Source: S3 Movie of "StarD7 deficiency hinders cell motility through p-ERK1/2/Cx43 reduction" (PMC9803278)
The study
The authors use HTR-8/SVneo cells, an immortalized, non-tumoral human trophoblast line, to study what the lipid transfer protein StarD7 does in cell migration, and whether the gap junction protein connexin 43 (Cx43) is involved. They silence StarD7 and follow cells in scratch-wound assays.

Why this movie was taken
It is one of three matching recordings of individual cells at the front of a wounded monolayer. Here the cells are stably silenced for StarD7 by shRNA (shD7) and transfected with pCx43-GFP. The other two movies show control (shC) and shD7 cells carrying the GFP-only plasmid. Cx43 and GFP are translated separately from one mRNA (IRES), so green marks transfected cells and is not a Cx43 fusion. Single panel, live fluorescence; one picture every 15 min, printed clock 0 to 120 min. The acellular space is to the left of the white dashed line. No scale bar is visible in the frames supplied (the related figure gives 630x).

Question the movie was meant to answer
How does a StarD7-silenced cell given exogenous Cx43 behave at the wound edge over two hours, in position and shape?

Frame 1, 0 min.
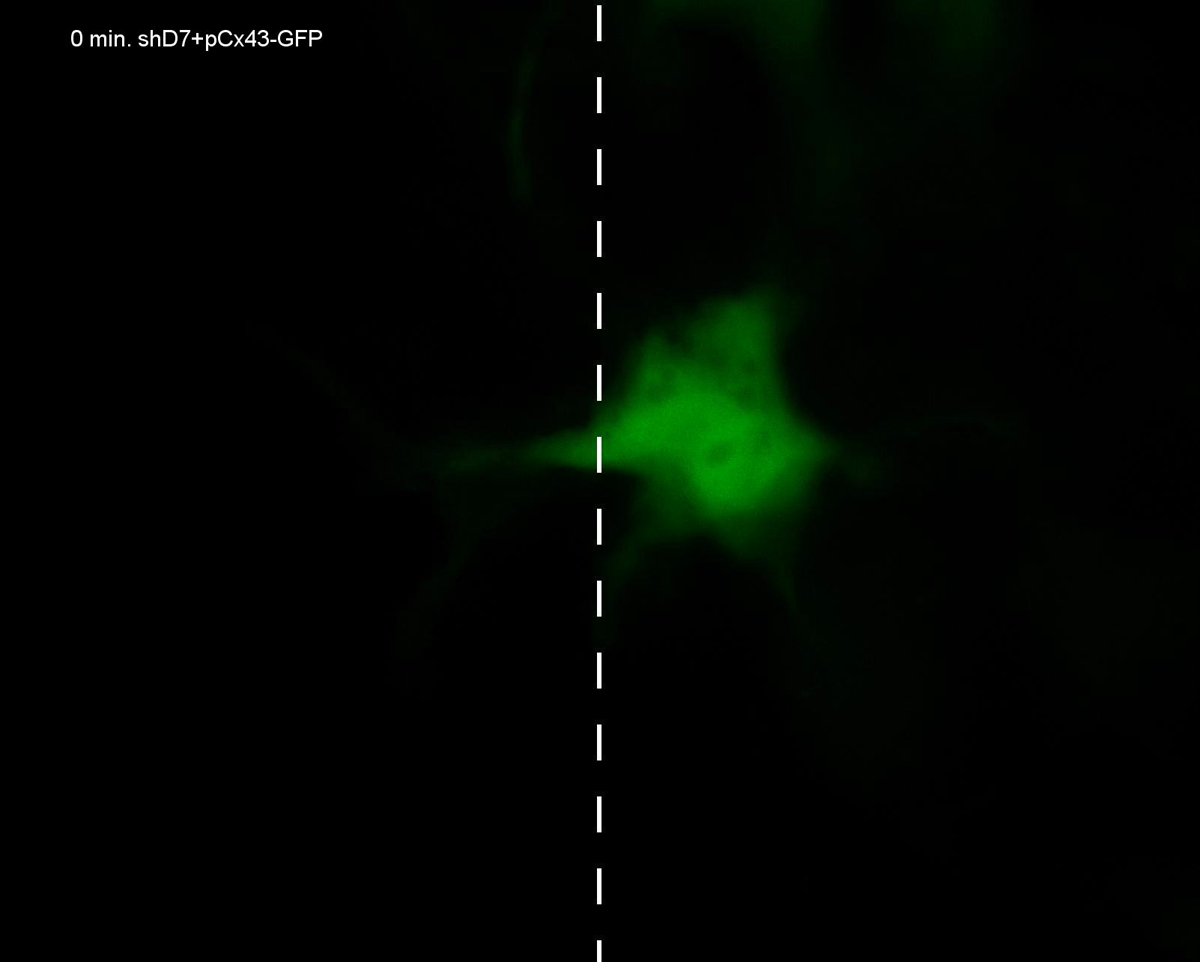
Trophoblasts such as HTR-8/SVneo migrate into a scratch by polarising: actin polymerisation pushes out a leading edge, new adhesions grip the substrate, and actomyosin pulls the body and rear along. Neighbours remain coupled through cadherin junctions and Cx43 gap junctions, and in other cells Cx43 also influences migration through its cytoplasmic tail, which interacts with cytoskeletal partners. StarD7 carries phosphatidylcholine, notably to mitochondria, so its loss could affect motility through energy supply, redox balance or junction proteins. The experiment asks how a StarD7-silenced cell behaves at the margin when Cx43 is supplied from a plasmid.

The transfected cell is already polarised toward the wound at 0 min. Its body lies behind the margin, while one tapering process crosses the line and thins into faint branches over the open space. Shorter points at its other sides and a thin rearward process suggest that it is still anchored in several directions, giving it a stellate shape. Free GFP fills the cytoplasm and probably the nucleus, where the dark oval may be a nucleolus; it shows cell shape and transfection, not where Cx43 sits. Neighbours are probably present but dim or untransfected, so contacts cannot be judged. A single frame cannot show whether the process is advancing.

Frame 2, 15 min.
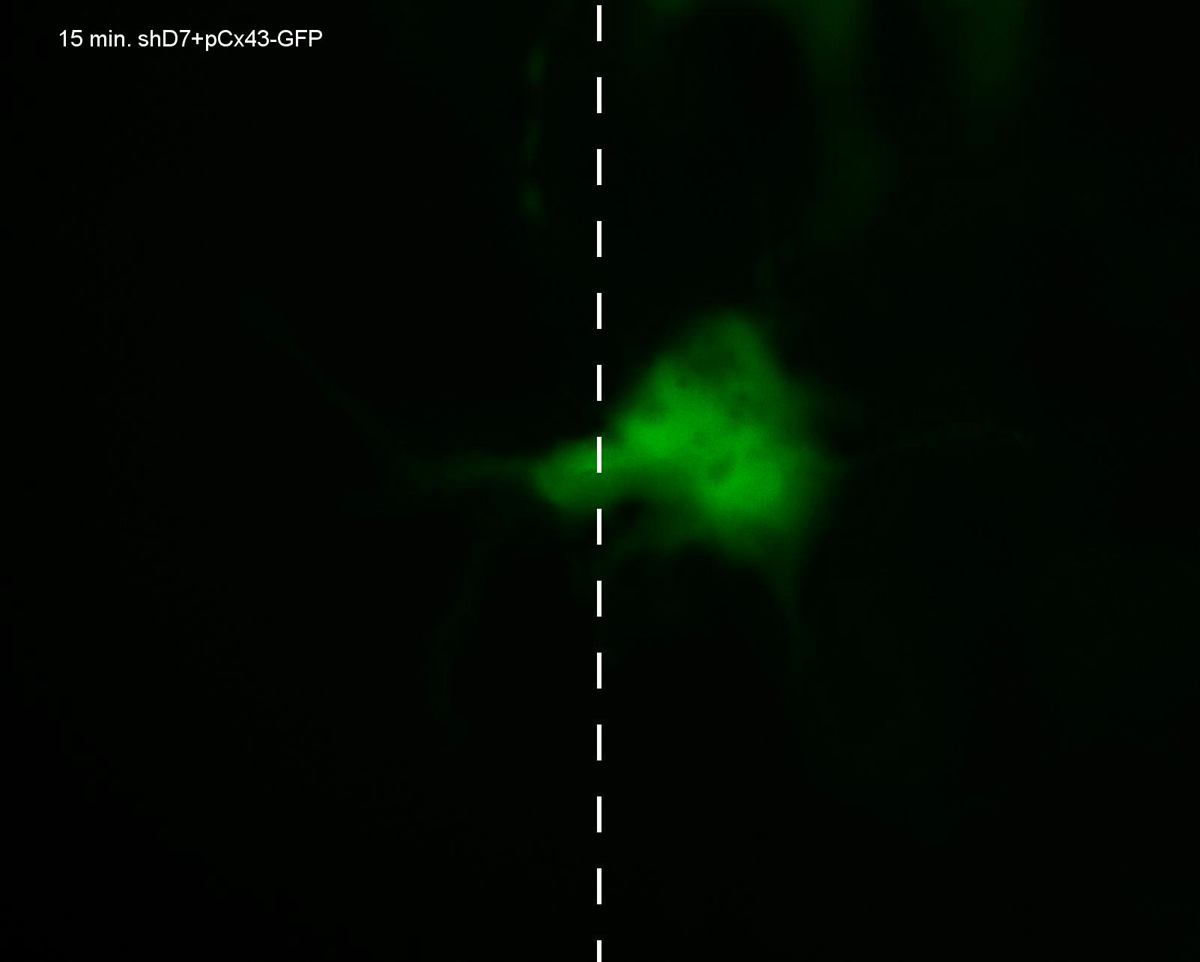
The trophoblast is shifting cytoplasm into its wound-facing process without yet carrying its body forward. The tapered stalk just past the margin has become a broad, blunt lobe. In widefield, free GFP brightness follows cell thickness, so the brighter lobe holds more cytoplasm. Its front sits about where the taper was already fading out, so the process has thickened more than it has lengthened. The putative nucleolus has not moved toward the wound.

Contraction of the cortex behind probably helps push cytoplasm forward, while actin may be widening the lobe. The notch between the two upper points has filled in and the rear corner has blunted, as expected if some side and rear attachments are loosening, although a thin rear process persists. Partial retraction of the process could also pile up cytoplasm there, but its faint distal branches still extend into the open space, which argues against a full collapse. One interval cannot show whether Cx43 is responsible.

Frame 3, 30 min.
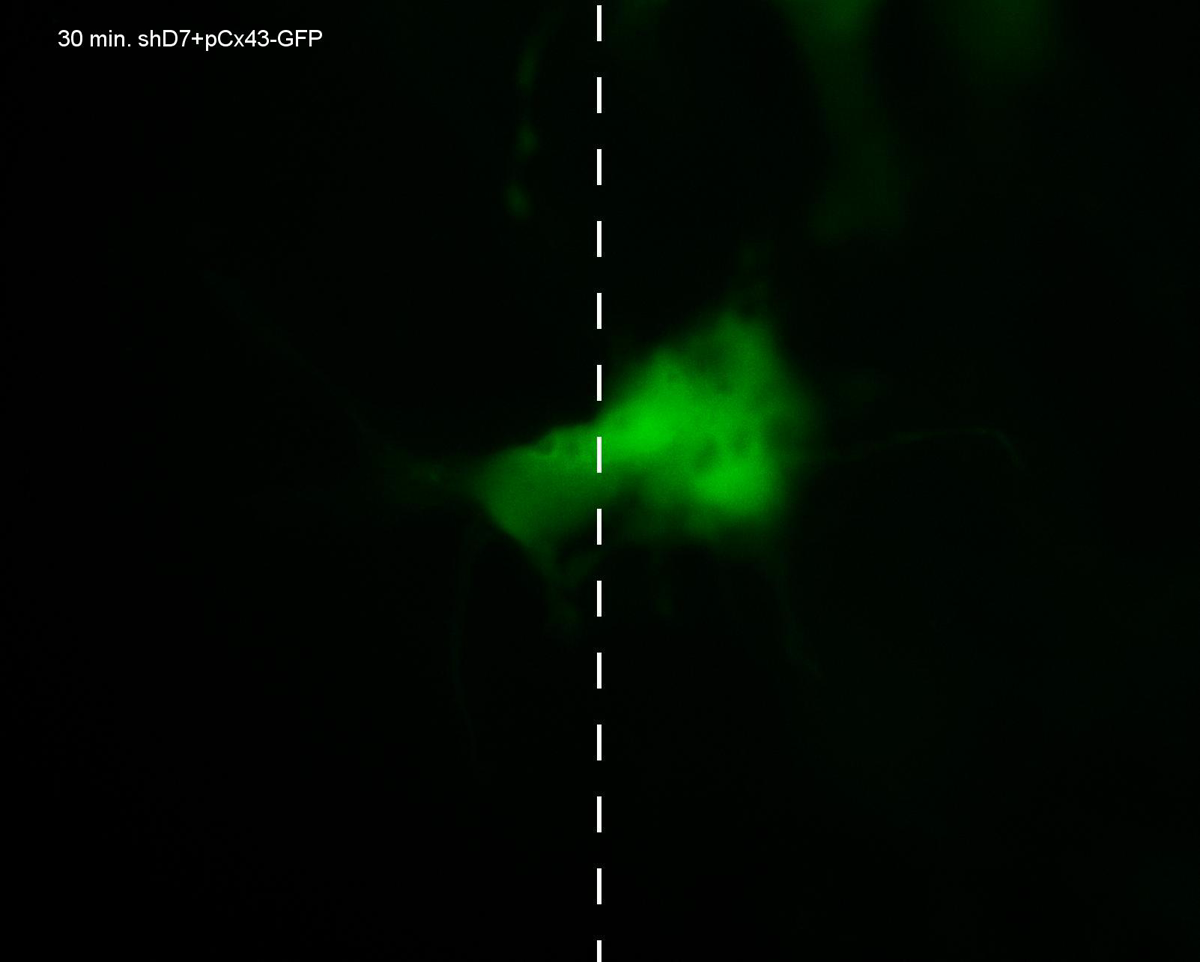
The trophoblast is now extending and spreading its front while starting to draw in its rear. The blunt lobe has advanced along the existing stalk and fanned out into a broad wedge with a new side projection, so partial retraction is now an unlikely explanation for the earlier thickening. Actin-driven protrusion probably widens the front, and the smooth, inward-curving edges between its projections suggest a cortex under tension between adhesion sites. Small dark spots along one lobe margin exclude GFP and may be vesicles or gaps between folds.

Behind, the cell's rear edge has moved modestly toward the wound and its trailing corner has narrowed to a thin strand. The long rear process persists, probably as a retraction fibre still stuck to the substrate. The putative nucleolus, now beside a second dark spot, has shifted only slightly, so most of the body remains behind the margin: the front is outpacing translocation of the nucleus.

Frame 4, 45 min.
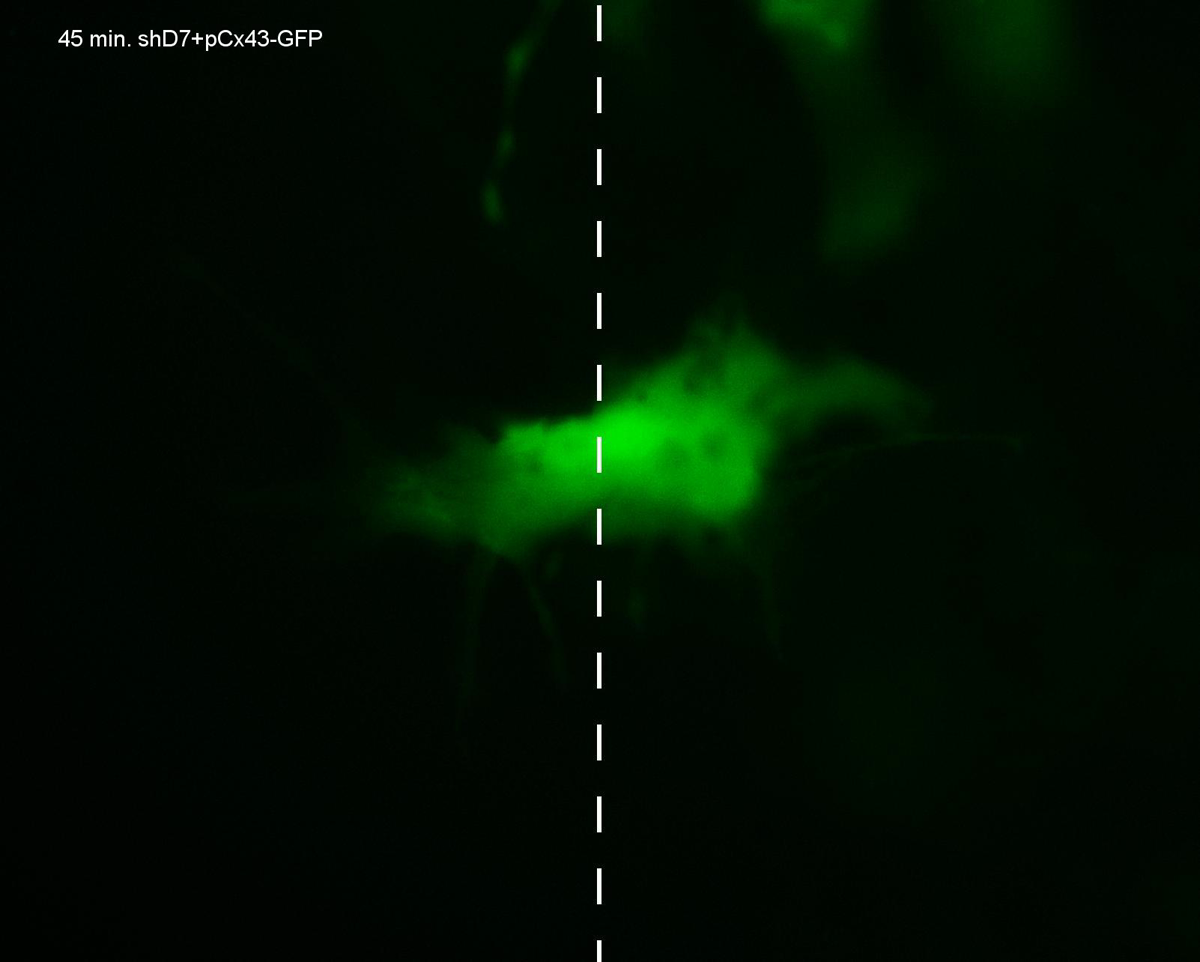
The trophoblast is now moving its body as well as its front toward the wound. Ahead of the bright lobe, a dim, streaked sheet has filled much of the former taper, probably a thin lamella supported by actin polymerisation and new adhesions. Brighter, thicker cytoplasm now spans the margin. The two dark spots in the body have moved forward together, as expected if both are nucleoli in one advancing nucleus, though vacuoles remain possible.

The side projection near the front has withdrawn, leaving thin strands that are probably retraction fibres, and the upper rear of the body has narrowed. Together with the forward shift of the main rear edge, this suggests that actomyosin is elongating the cell along the wound axis. Release is incomplete: the long rear process persists, and a broad, blurred tail now extends behind. It could be stretched cytoplasm still attached, a new rearward protrusion, or an overlapping neighbour.

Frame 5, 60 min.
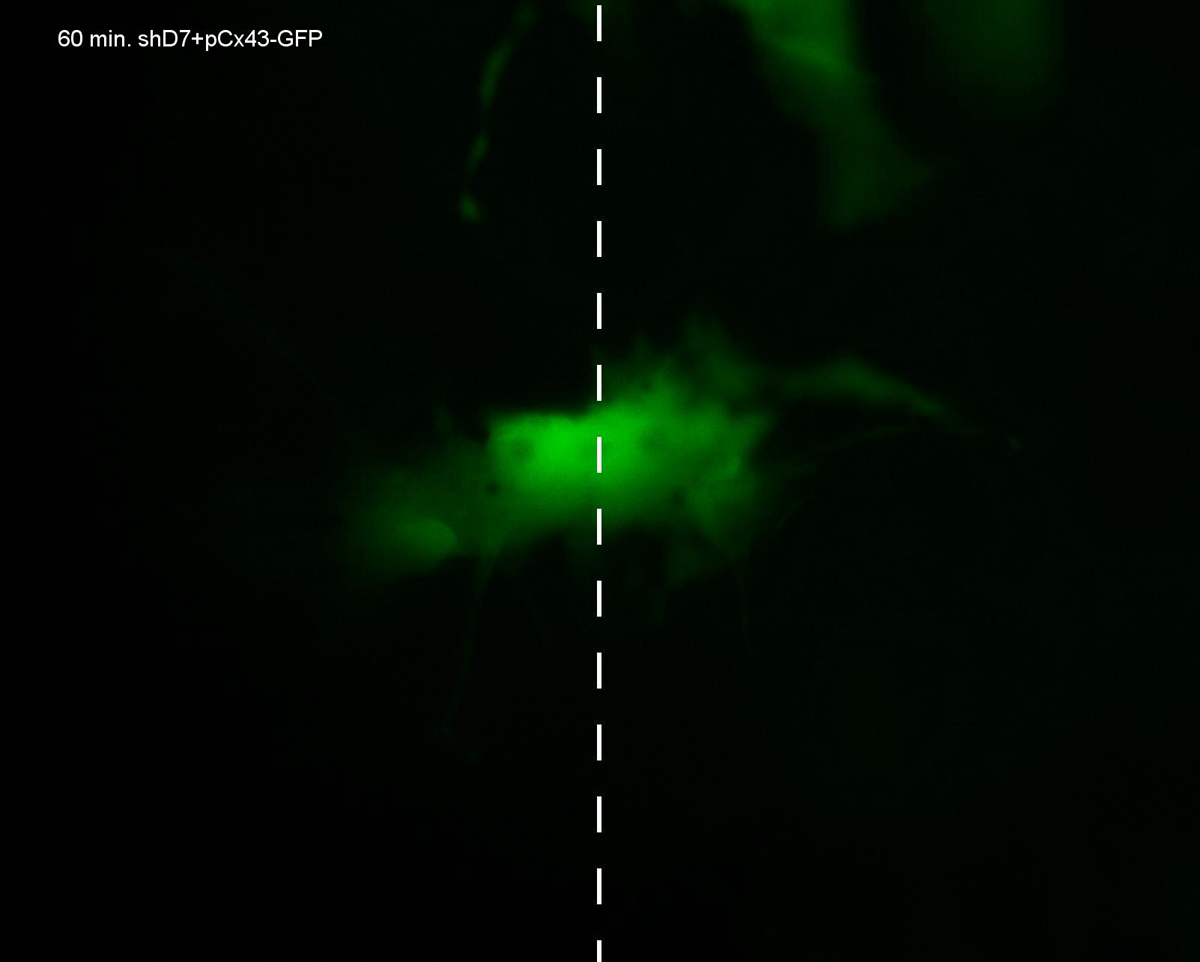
The trophoblast is now hauling its contents into the wound faster than its front advances. The thickest cytoplasm has moved from just behind the margin to just beyond it, and nearly half of the cell's GFP now lies past the margin, up from about a third. The lamella edge gained only about a third of the distance covered by the thick core. The old rear process's tip stays almost fixed, so stage drift does not explain this. The paired dark spots seen at 45 min probably correspond to a similar pair nearer the margin, as expected if the nucleus is moving too, but the step is too long to match them with certainty.

Behind, the body has dimmed and broken into ragged points, probably because actomyosin is contracting it against points that still adhere. The broad tail has narrowed to a strand with a faint neck, while its outer end now meets the old rear process. Cytoplasm is probably being drawn out or squeezed along a line that remains anchored, though a neighbour's process is still possible. At the front, the lamella carries a rounded, brighter lobe, perhaps a ruffle, fold or local thickening.

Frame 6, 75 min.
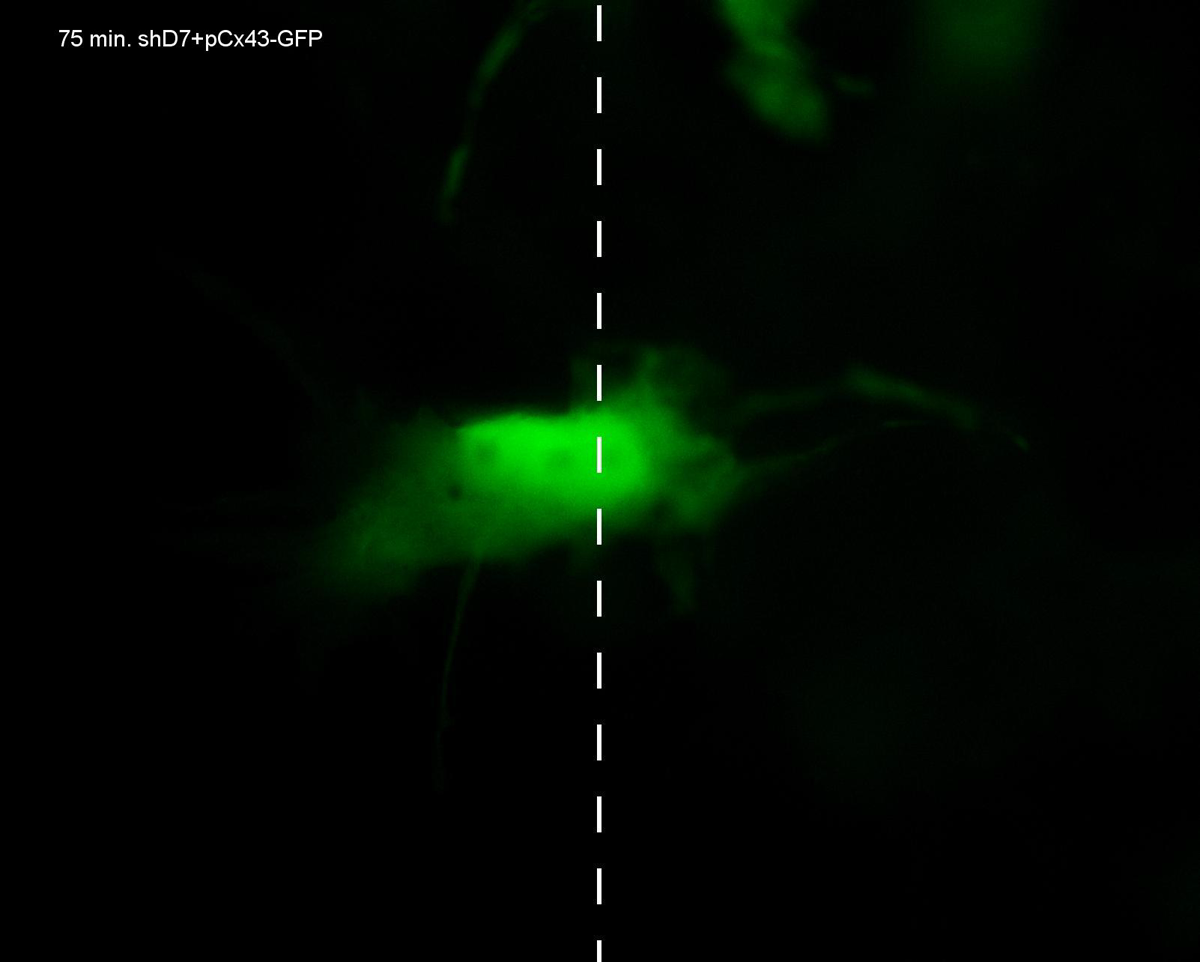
The trophoblast is now pulling its body into the wound with its front advancing at a similar pace. Three broad dark spots, probably nucleoli, move forward together within the brightest part of the cell, so that part probably includes the nucleus, where free GFP can accumulate; no DNA stain confirms it. A smaller, sharper spot ahead, probably a vesicle or vacuole, advances as well, so the surrounding cytoplasm is moving too. About two thirds of the cell now lies beyond the margin, and the body left behind is a thin, ragged remnant. The distal tail tip has not moved toward the wound, so stage drift does not explain this.

Actomyosin is probably contracting while rear adhesions give way only in part. The GFP-filled tail has thinned yet now reaches further along toward the fixed tip, beside the older thin strand. This favours trailing cytoplasm drawn along an anchored line over a neighbour's process. In front, the lamella has filled in and moved outward, and the rounded lobe has merged into it, fitting a transient ruffle or fold. A transfected neighbour behind the margin has also shortened, so retraction is not unique to this cell.

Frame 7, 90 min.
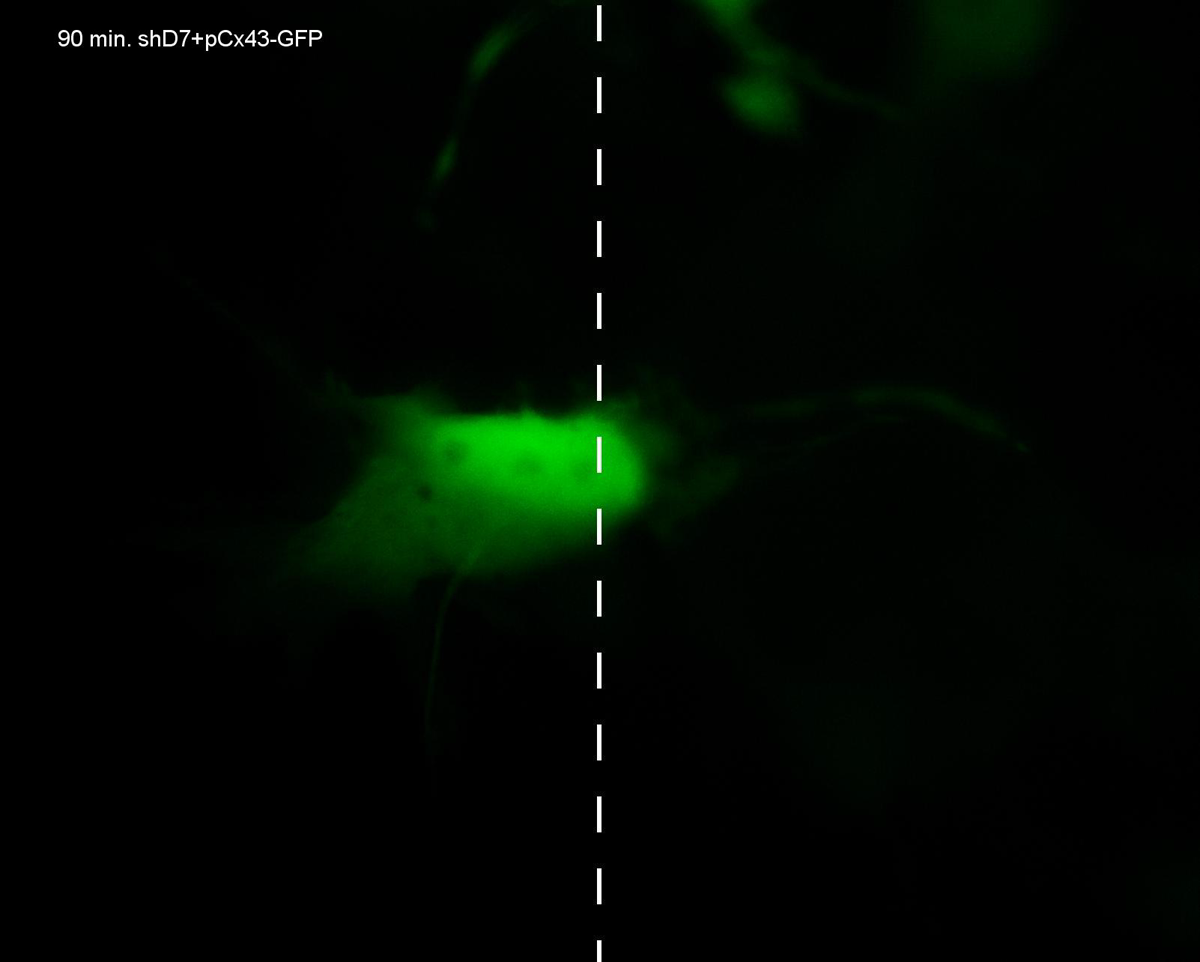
The trophoblast is now emptying its rear while its nucleus continues toward the wound. The presumed nucleoli lie within a smooth, bright oval and have moved forward together by similar distances, as has the sharper vesicle or vacuole, while the distal tail tip stayed put. About five sixths of the cell's GFP-filled area now lies beyond the margin, and most of the oval is across it.

Behind the margin, the ragged remnant and its upper projection have faded to a dim residue, leaving a rounded rear boundary. Actomyosin contraction probably drives cytoplasm and nucleus forward while the thin lamella ahead spreads slightly. The tail is dimmer, but its GFP-filled part now stretches almost to the old anchored tip, so the tail is lengthening as the body leaves and detachment is incomplete. A shift in focus may sharpen the oval, but could not alone explain the coordinated advance.

